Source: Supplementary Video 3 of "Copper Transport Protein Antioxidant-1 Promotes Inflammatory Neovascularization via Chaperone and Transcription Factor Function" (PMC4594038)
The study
The authors compare wild-type and Atox1 knockout mice, and cultured endothelial cells, to ask what Atox1 does in inflammation and new vessel growth.

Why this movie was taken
It is one of four intravital recordings, from two wild-type and two Atox1 knockout mice, made in living, anaesthetised animals. TNFα was injected into the scrotum and the cremaster muscle was exposed three hours later to film its post-capillary venules (60x objective). Red is Alexa Fluor 647 anti-Gr-1 antibody, infused to label neutrophils; the grey image is bright field. Single panel. The genotype is not printed; from the file order this is probably an Atox1 knockout mouse, but that is not certain. The printed clock runs from 0 to about 3 min over 361 frames, about 0.5 s apart. Scale bar 10 µm. Vessel edges and flow direction are not labelled.

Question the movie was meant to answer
How do labelled neutrophils behave in a TNFα-inflamed venule over time, and does this depend on Atox1?

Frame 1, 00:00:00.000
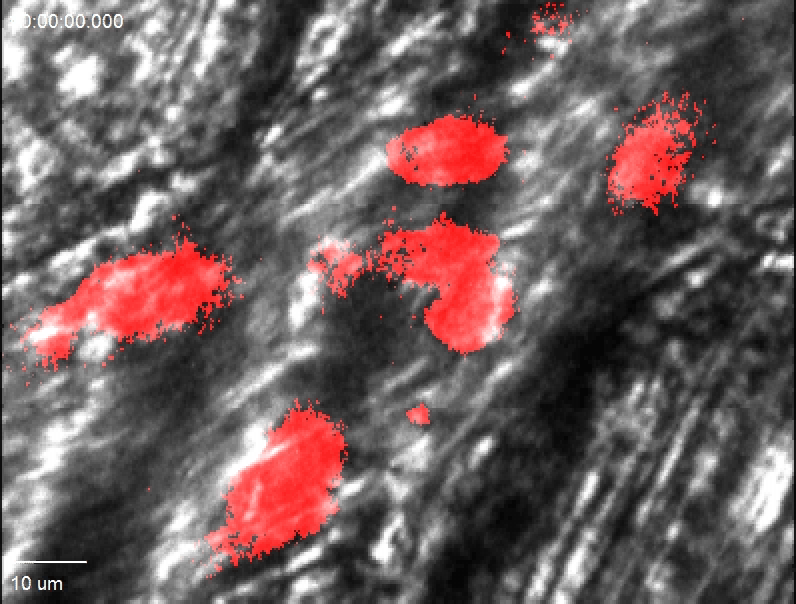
In this living mouse, TNFα has had about three hours to inflame the cremaster muscle, and Gr-1-labelled leukocytes are already gathered at the venule. Most are probably neutrophils, although anti-Gr-1 can also bind some monocytes. In such venules, cytokine-activated endothelium displays selectins, which slow neutrophils into rolling, and ICAM-1, which β2 integrins grip to arrest them. Arrested cells then flatten, crawl and may squeeze through the wall into tissue. Atox1 passes copper to ATP7A and can also act as a transcription factor. The experiment asks whether its loss weakens this recruitment, perhaps through lower endothelial adhesion-molecule expression.

Here, five main Gr-1-positive bodies lie among obliquely running tissue, with muscle fibres alongside. Several are elongated, roughly 15 to 28 µm long, well above a round mouse neutrophil's 7 to 10 µm. One tapers to a tail, and the central body is bent, so spread, polarised cells are likely; touching neighbours or bloom in the thresholded signal could also enlarge them. Their compact outlines argue against fast free flow, but one frame cannot separate slow rolling, firm adhesion and crawling, or show which cells are inside the vessel. Without a confirmed genotype or comparison, it also says nothing yet about Atox1.

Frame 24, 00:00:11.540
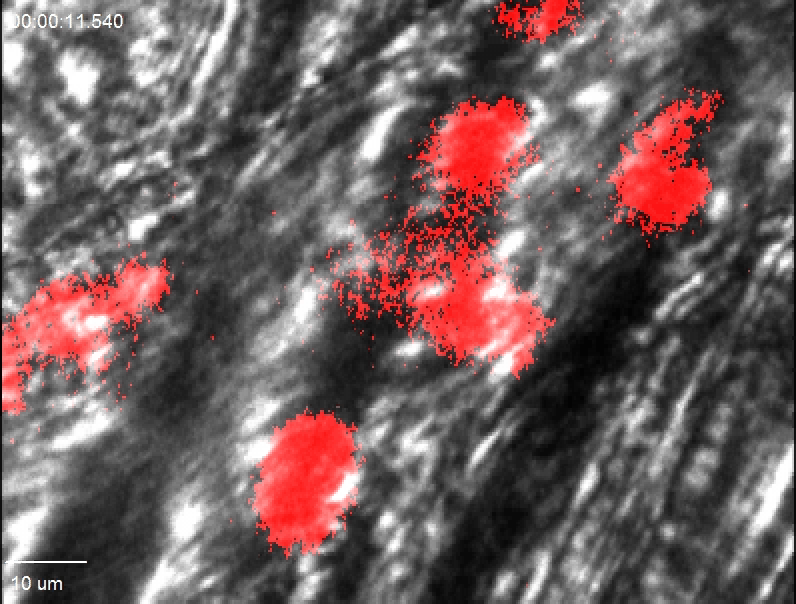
The labelled leukocytes mostly hold their places, so firm adhesion, with at most slow crawling, now fits better than rolling. Over the first 9.5 s, the upper oval cell and the lower cell each creep about 2 µm the same way, while nearby tissue landmarks barely move. That is roughly 10–15 µm/min, the range known for integrin-dependent crawling, although flow pushing on anchored cells could contribute. The lower cell's tail shortens, which may be rear retraction.

A small Gr-1-positive spot travels about 10 µm in 7.5 s toward the bent central cell and is then no longer distinct. At over 1 µm/s it is faster than crawling; it may be a membrane fragment, or part of a slowly rolling cell.

Between 9.5 and 11.5 s, several cells change outline together and the muscle texture changes too, so the lower cell's rounding and the leftmost cell's apparent jump probably reflect a focal shift. No transmigration is demonstrated.

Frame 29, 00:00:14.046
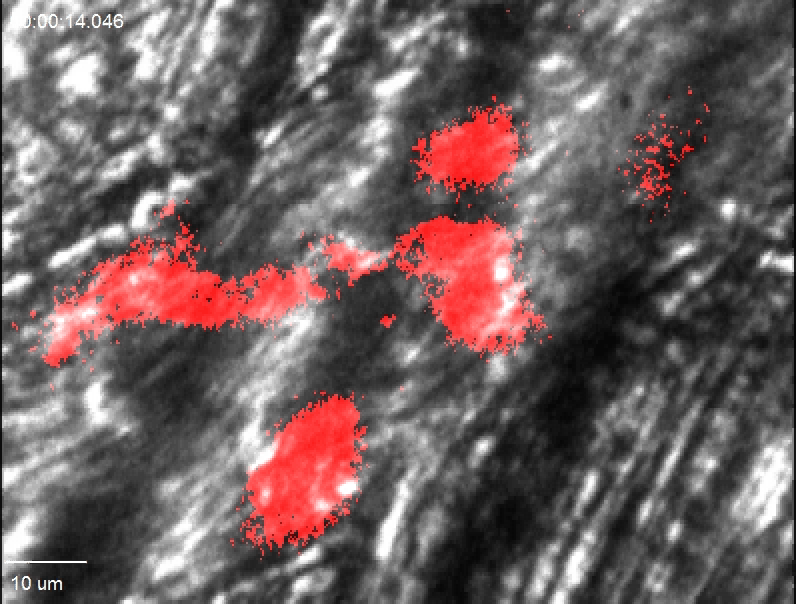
The recruited leukocytes appear to lie at different depths in and around the venule, and tissue movement, perhaps from breathing or muscle twitching, is probably carrying them through the focal plane. The rightmost cell fades almost in place while the one at the upper edge also disappears, and the muscle texture changes with them. Detachment into flow should displace a cell, and transmigration normally takes minutes.

Meanwhile, Gr-1 signal fills the gap between the leftmost and central cells, making a band nearly 40 µm long. It thickens from scattered patches rather than advancing from one end, and much of it appears within a second, too fast for crawling. It is probably one or more spread neutrophils coming into focus, with touching cells likely; a membrane tether would usually be thinner.

The upper oval and lower cells hold their places, supporting firm adhesion. The lower cell's tail returns within half a second, weakening my earlier suggestion of rear retraction.

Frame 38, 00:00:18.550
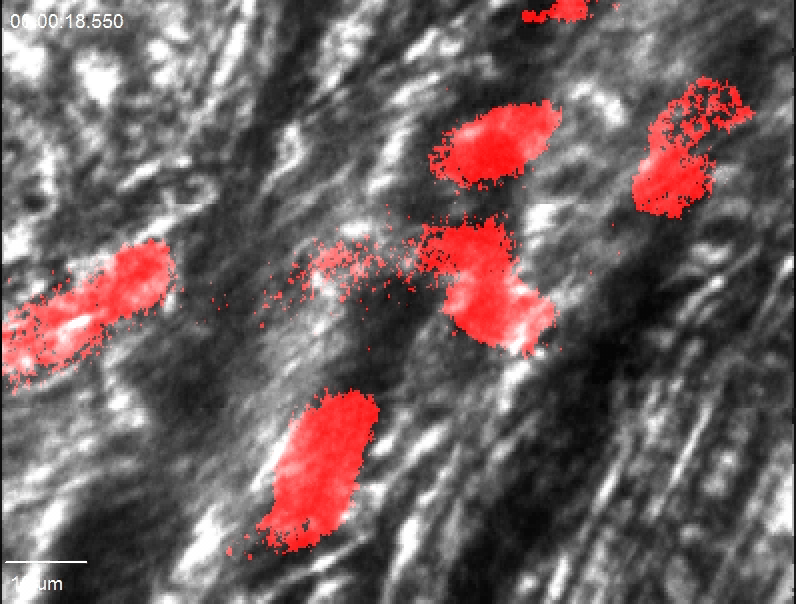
The recruited neutrophils are still held in place, and the cells that faded earlier reappear where they were. The rightmost cell brightens from scattered specks into a compact body within about 3 s, and signal returns at the upper edge. This supports depth movement and argues against detachment or transmigration. The rightmost cell again carries the fainter, hooked extension it showed at about 11–12 s, so this is probably a refocused protrusion or neighbour rather than newly grown.

The long band breaks up: its middle thins to specks in place, without withdrawing toward either end, leaving a separate elongated leftmost cell. A retracting tether is therefore unlikely, and the band was probably several cells at overlapping depths. A brief bridge between the upper oval and central cells, gone within about a second, does not show lasting contact.

The tissue lurches about 2 µm in the final half second, and the cells hardly follow. Before that, the upper oval cell's front has already gained about 4 µm and the lower cell's front about 1 µm, with both rears advancing about 1 µm or less. Tissue drift therefore does not explain the advance; slow crawling does, although refocusing must exaggerate part of the oval cell's gain.

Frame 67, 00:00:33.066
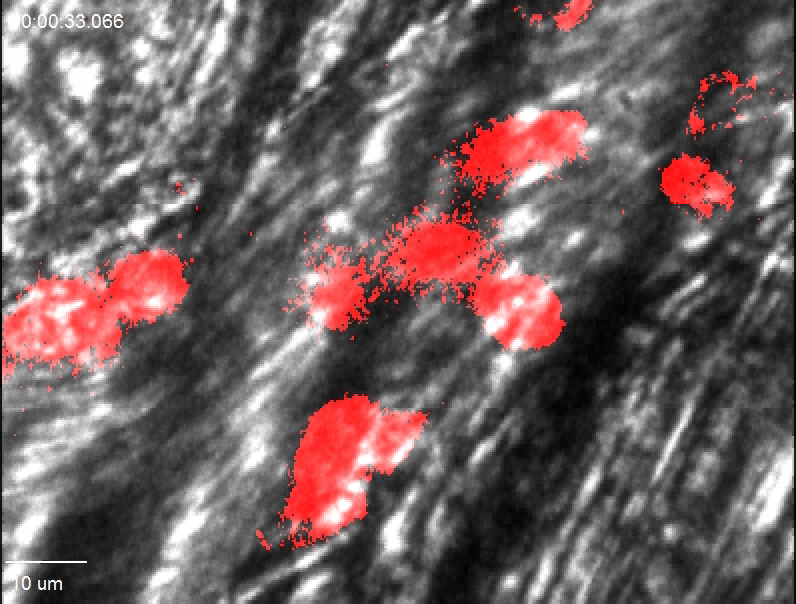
The recruited leukocytes stay attached but keep reshaping, and several long profiles resolve into pieces the size of single cells. The bent central body narrows at its bend over about 10 s, leaving a round lower body about 10 µm across beside a hazier upper one. The leftmost body develops a waist within the last 2.5 s. My early reading of the central bend as one spread, polarised cell now looks wrong; these are probably clustered neutrophils at different depths, although one cell constricting could look similar.

The lower cell gives the best sign of active motility: a pointed bulge lengthens into a side lobe about 5 µm long over roughly 12 s. That pace suits an actin-driven pseudopod, but a second cell emerging from beneath remains possible. After 21 s, the upper oval cell's front advances about 2–3 µm while tissue landmarks stay nearly still, so crawling at 10–15 µm/min gains further support. The rightmost cell loses its link to the hooked extension, which fades in place, favouring a separate cell.

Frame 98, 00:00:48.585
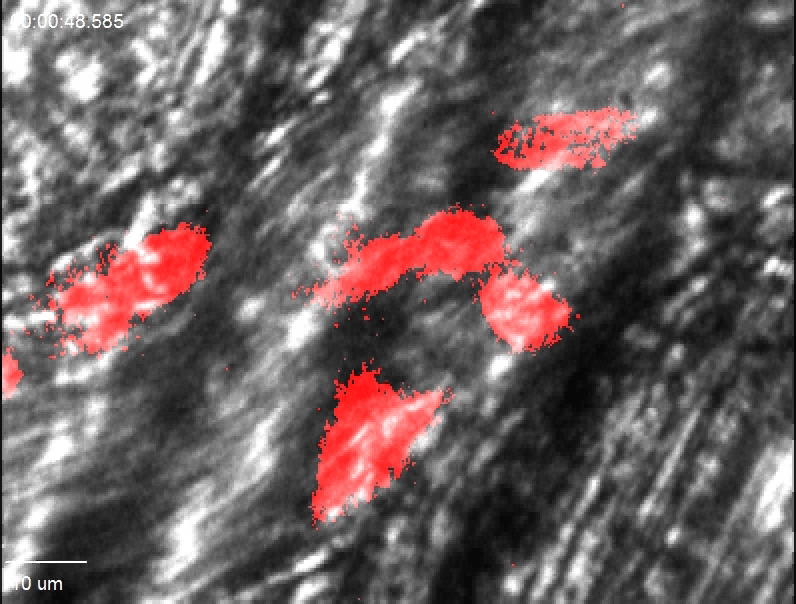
The attached leukocytes are now clearly crawling, and several cells advance the same way. The upper oval cell's front advances steadily by about 6 µm, roughly 20 µm/min, and its rear comes forward by nearly as much, lagging by no more than about a micrometre in the first 5 s. Tissue landmarks stay nearly still and the right-hand central cell shifts only about 1 µm, so tissue drift cannot explain this. Whole-cell displacement suggests actin-driven protrusion coupled to integrin release and contraction behind. Which end leads is not resolved, and flow could add a push.

The leftmost and lower bodies also advance along the tissue's oblique grain, the lower cell by about 4 µm at both ends. Its side lobe joins its body in a wedge while the rear narrows, favouring a pseudopod over a second cell. The left central cell extends about 5 µm over 10 s to touch its neighbour, then thins; only contact is shown, not fusion or signalling.

The rightmost cell fades in place again, probably leaving focus. Transmigration remains undemonstrated.

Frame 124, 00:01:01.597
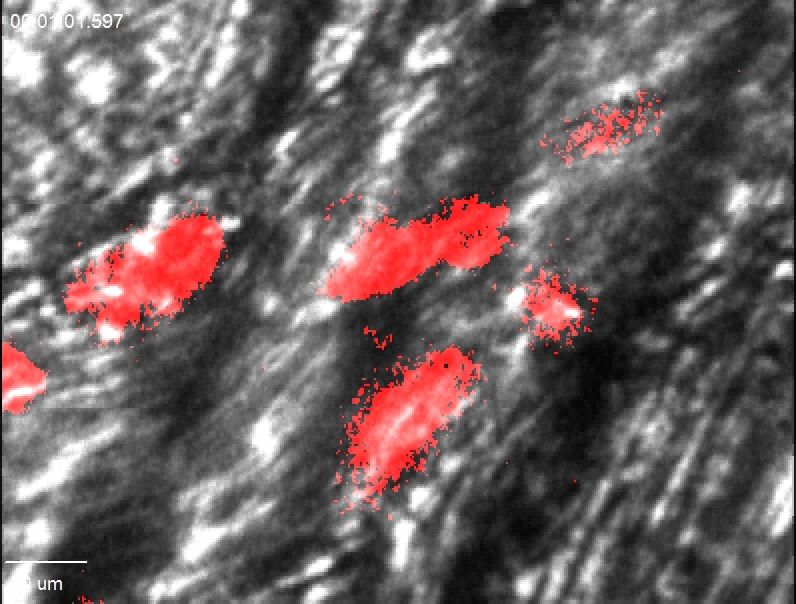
The lower leukocyte appears to settle on one leading edge, behaving like a crawling neutrophil choosing between two pseudopods. Its blunt left lobe persists until about 55 s, then folds into the body within 4–5 s while the right lobe lengthens. The front advances roughly 6 µm; the rear trails by about 2 µm at 57 s and has nearly caught up by the end, leaving a streamlined cell about 19 µm long. Nearby tissue shifts only about 1 µm. Competition for Rac-driven actin assembly, with myosin contraction elsewhere, probably underlies this, although flow or a depth change could help reshape the outline.

The left central cell draws in its ragged tail and thickens. Its link to the right central cell narrows almost to nothing by 57 s, then broadens again, so the contact is labile rather than fused. Another Gr-1-positive cell enters past the leftmost one, about 3 µm further in.

The upper oval cell keeps crawling, its front gaining about 4 µm at roughly 20 µm/min, while it loses signal from its middle first. The round cell below the central pair becomes speckled. Both are probably leaving focus; transmigration cannot be excluded, but is not shown.

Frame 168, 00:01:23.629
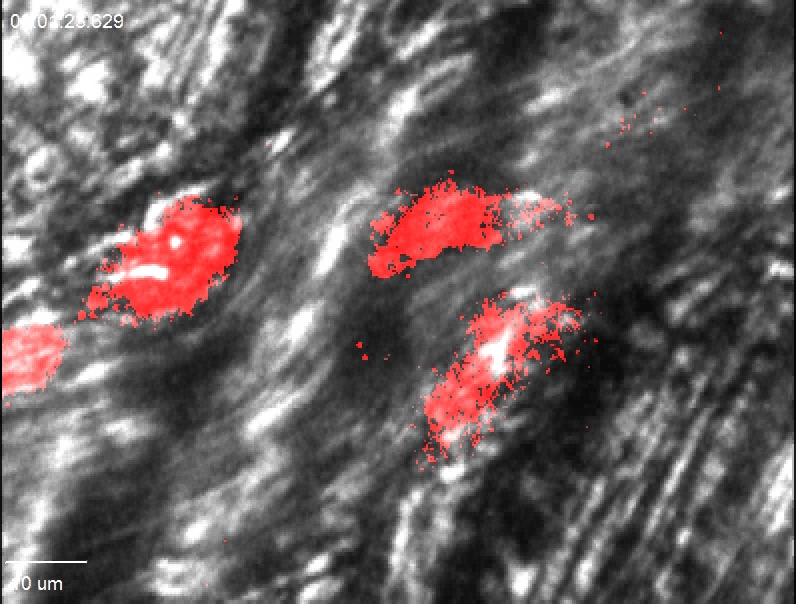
The attached leukocytes keep crawling in a shared direction, each at its own pace, and the lower one now reaches a neighbour. In the first 7.5 s its rear comes forward about 4 µm and its front about 2 µm; by 13 s the rear has gained roughly 7 µm and the front 3–4 µm. The cell therefore shortens, consistent with myosin-driven tail retraction, although fading tail signal could exaggerate this. By about 76 s its signal joins the round cell ahead, which has barely moved. Tissue landmarks stay nearly still, so this is not drift. Contact or overlap at different depths are both possible.

The neck in the central pair fills in by about 69 s. The rear then advances roughly 6 µm while the front thins to specks, probably as that part leaves focus. My earlier reading of two cells in labile contact is therefore less secure; one reshaping cell is possible.

The leftmost cell gains only about 2 µm, becoming more compact with a short tail. The round cell's dimming and return in place favour a depth change. The upper oval cell fades almost completely, but its last specks lie about 3–4 µm further along, so it was probably still crawling as it left focus; transmigration remains unproven.

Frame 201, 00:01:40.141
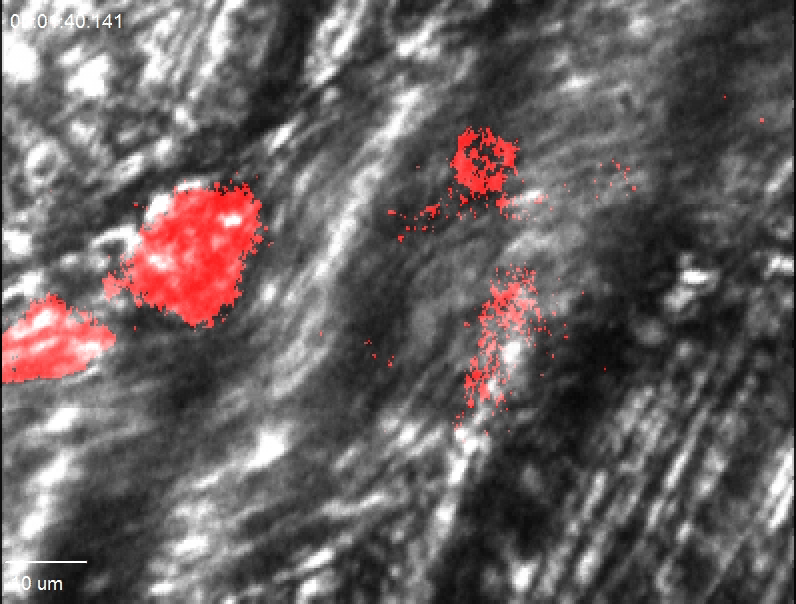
The central leukocyte appears to change direction, dropping one leading edge and committing to another. Its old front keeps thinning while a new point grows from its side, advancing about 4 µm in 5.5 s and then slowing. Signal next drains from the rear, leaving a round body about 8 µm across with a faint tail. Upper tissue landmarks barely move, so an actin-driven turn followed by rear contraction is likely. The fading front I attributed to focus loss may instead have been an abandoned pseudopod. However, the dim centre and patchy tail allow a depth change, or a second cell coming into focus; transmigration is not demonstrated.

At the left, the following cell advances a tapered front about 6 µm, near 20 µm/min, closing on the leader, which gains only 2–3 µm as its tail shortens. They may share a favoured path of adhesion or chemoattractant.

The lower cell group becomes narrower, steeper and speckled, with nearby texture changing, so turning cannot be separated from focus loss there.

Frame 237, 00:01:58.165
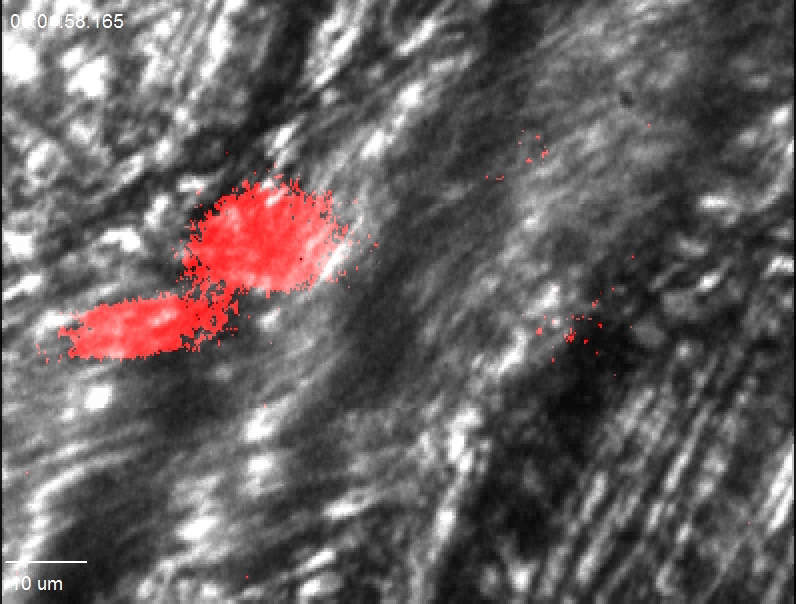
The two rearmost leukocytes, in line along the same path, keep crawling, and the follower catches the leader. Until about 1:55, the follower's tapered front gains roughly 5 µm, near 20 µm/min, meeting the leader's tail by about 1:49. The leader remodels rather than stalling: its forward side bulges into a point, advancing about 4 µm while its tail shortens, as expected from actin protrusion with rear contraction. Contact is plausible, but overlap at different depths is not excluded.

The patchy signal of the lower cell also shifts about 5 µm the same way, so this cell is probably crawling too, although fading at its rear contributes. The central cell loses its patchy tail and lengthens to an oval ring about 12 µm long, its front advancing about 3 µm. Anti-Gr-1 binds surface antigen, so a stronger rim is plausible, though thresholding could exaggerate it.

Only in the last half second, both crawling cells jump 4–5 µm together while the central and lower cells nearly vanish. That is far too fast for crawling. A breath or twitch probably displaced the tissue; bright-field landmarks stay put, perhaps because the two channels are recorded at slightly different moments. Detachment or transmigration is not shown.

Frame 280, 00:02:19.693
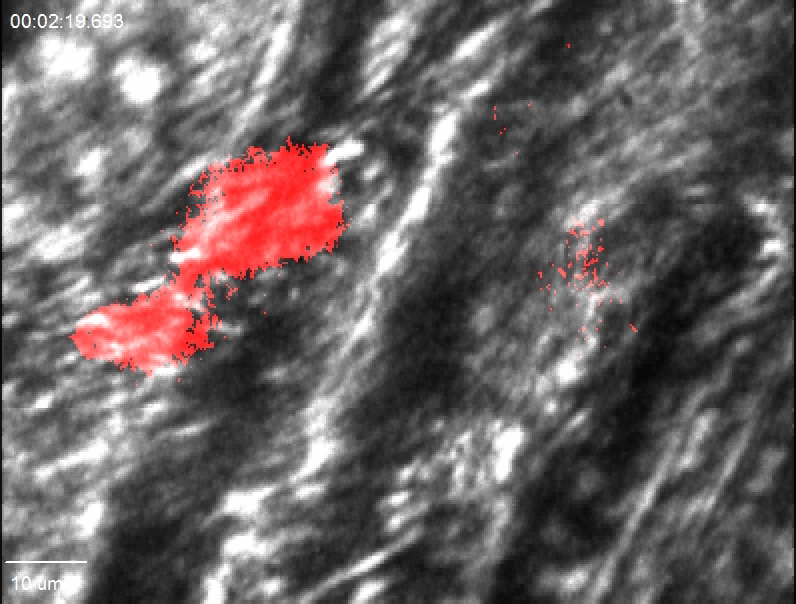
The two linked leukocytes are still attached and crawling. The shared jump of 4–5 µm just before this interval reverses within half a second, and the central and lower cells reappear where they were, so a brief tissue jerk fits better than detachment or transmigration. Another jerk at about 2:04 blurs the whole field for a second and hides every other cell, and they too return.

From the reset position, the leader's front gains about 3 µm in 15 s while settled landmarks barely move, roughly 12 µm/min. It bulges into two lobes with a notch between, probably competing actin-driven protrusions. At about 20 by 16 µm, it is either well spread or more than one cell. The follower's rear advances about 4 µm and its front about 3 µm, so it keeps pace. The narrow junction thins and refills, as a labile contact or tail would.

The central ring fades in place. The lower, muscle-side cell's signal instead shifts about 4 µm the same way before breaking into patches, so it is probably crawling while leaving focus. Selective dimming argues against general bleaching; transmigration remains possible but unshown. In the final half second the tissue lurches about 5.5 µm while the cells move only about 1 µm, so their last outlines are less reliable.

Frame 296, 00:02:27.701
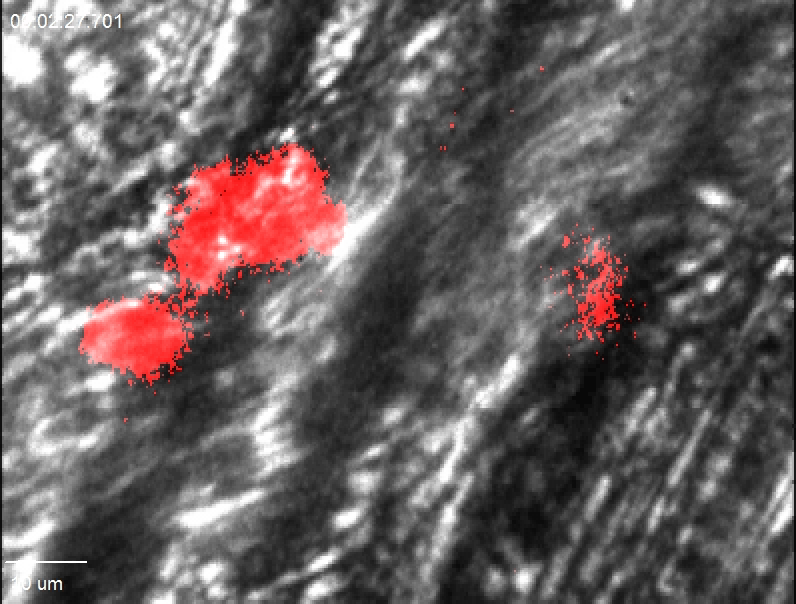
The linked leukocytes stay attached but slow down over these 8 s. The leader's front gains only about 1–1.5 µm, and the follower's rear about 2 µm while its front stays put, so the follower becomes a rounder oval about 13 µm long. Its longer outline at the start coincides with a tissue jerk and should not be read as a protrusion later withdrawn. Its junction with the leader thins to specks, which weaker contact or part of a flat protrusion leaving focus could explain.

The leader's blunt front becomes a rounded point on one flank while the other corner recedes slightly, perhaps a shift in the dominant pseudopod.

The surrounding tissue twitches repeatedly between about 2:20 and 2:23, by 4–7 µm each time, and always returns; from about 2:23 landmarks are steady to within half a micrometre. The leukocytes move less, up to about 3 µm in the largest twitch, and settle back. The slowing can therefore be judged against stable tissue. At the dim cell beside the muscle, the forward patch fades while the rear part fills in, favouring refocusing over departure or transmigration.

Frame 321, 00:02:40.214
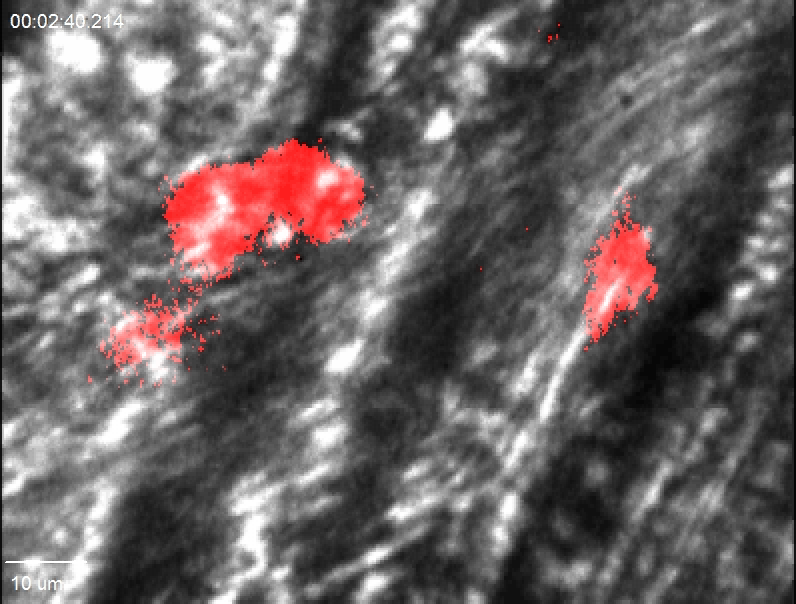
Two groups of leukocytes crawl in the same direction, and the cell beside the muscle becomes the clearer example. It fills in from specks between about 2:28 and 2:34, then its front advances about 2 µm in 6 s, near 20 µm/min, while its rear stays put and it stretches to roughly 15 µm. Landmarks are steady apart from brief twitches. A spread leukocyte returning to focus and crawling fits this better than a new arrival.

The leading body also extends: its front gains roughly 2.5 µm by about 2:39, near 13 µm/min, while its far left edge barely moves. Actin-driven protrusion from an anchored rear fits this, with possible help from flow. Its underside then hollows, leaving two broad lobes in an arch. This could be one flexible neutrophil bending, but two touching cells now look more likely.

The follower's rear moves up about 2.5 µm while its signal dims steadily, so part of this could be fading; slow crawling remains likely. It fades sharply only in the last half second, when the tissue lurches about 7 µm and the leukocytes hardly move, favouring a twitch or defocus. Transmigration remains unshown.

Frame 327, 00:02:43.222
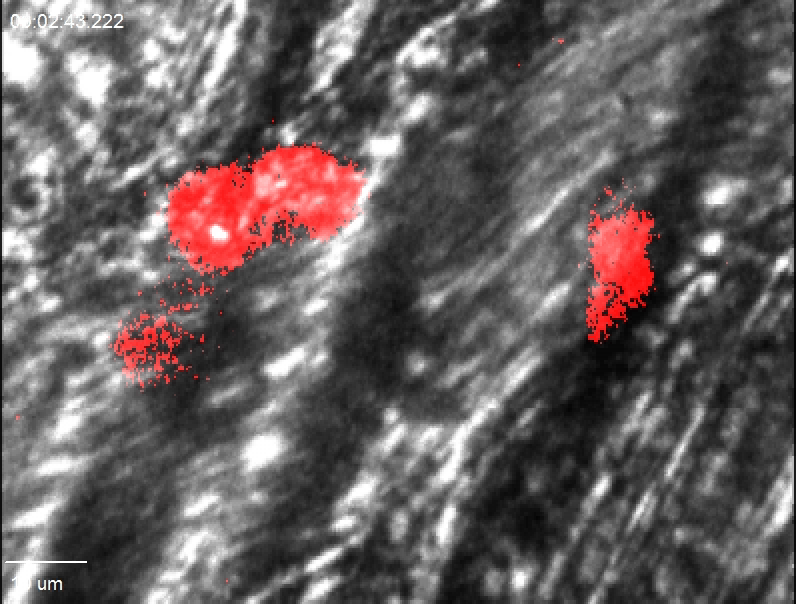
The attached leukocytes make little progress over these 3 s, while rhythmic tissue motion carries them in and out of focus. The follower fills in within half a second, fades, fills in again and fades again, all in place, at roughly 1.5 s intervals. The tissue is also jerked sideways by 5–7 µm in single frames at about 2:40.2 and 2:41.7, both times when the follower is faint, and it returns within half a second. Breathing is a likely driver, although sampling every 0.5 s could disguise its true rate. The cell beside the muscle is smallest at about 2:41, when the follower is compact and bright, and fuller when the follower first fades, as expected if they lie at different depths. Its front edges forward about 1 µm. This strengthens defocus over detachment or transmigration.

The leading body's front and rear make no net advance. Its two lobes, each about 10–13 µm across, become more clearly divided by a cleft in the upper margin opposite the underside hollow. Two touching neutrophils therefore gain support, although one constricted cell remains possible.

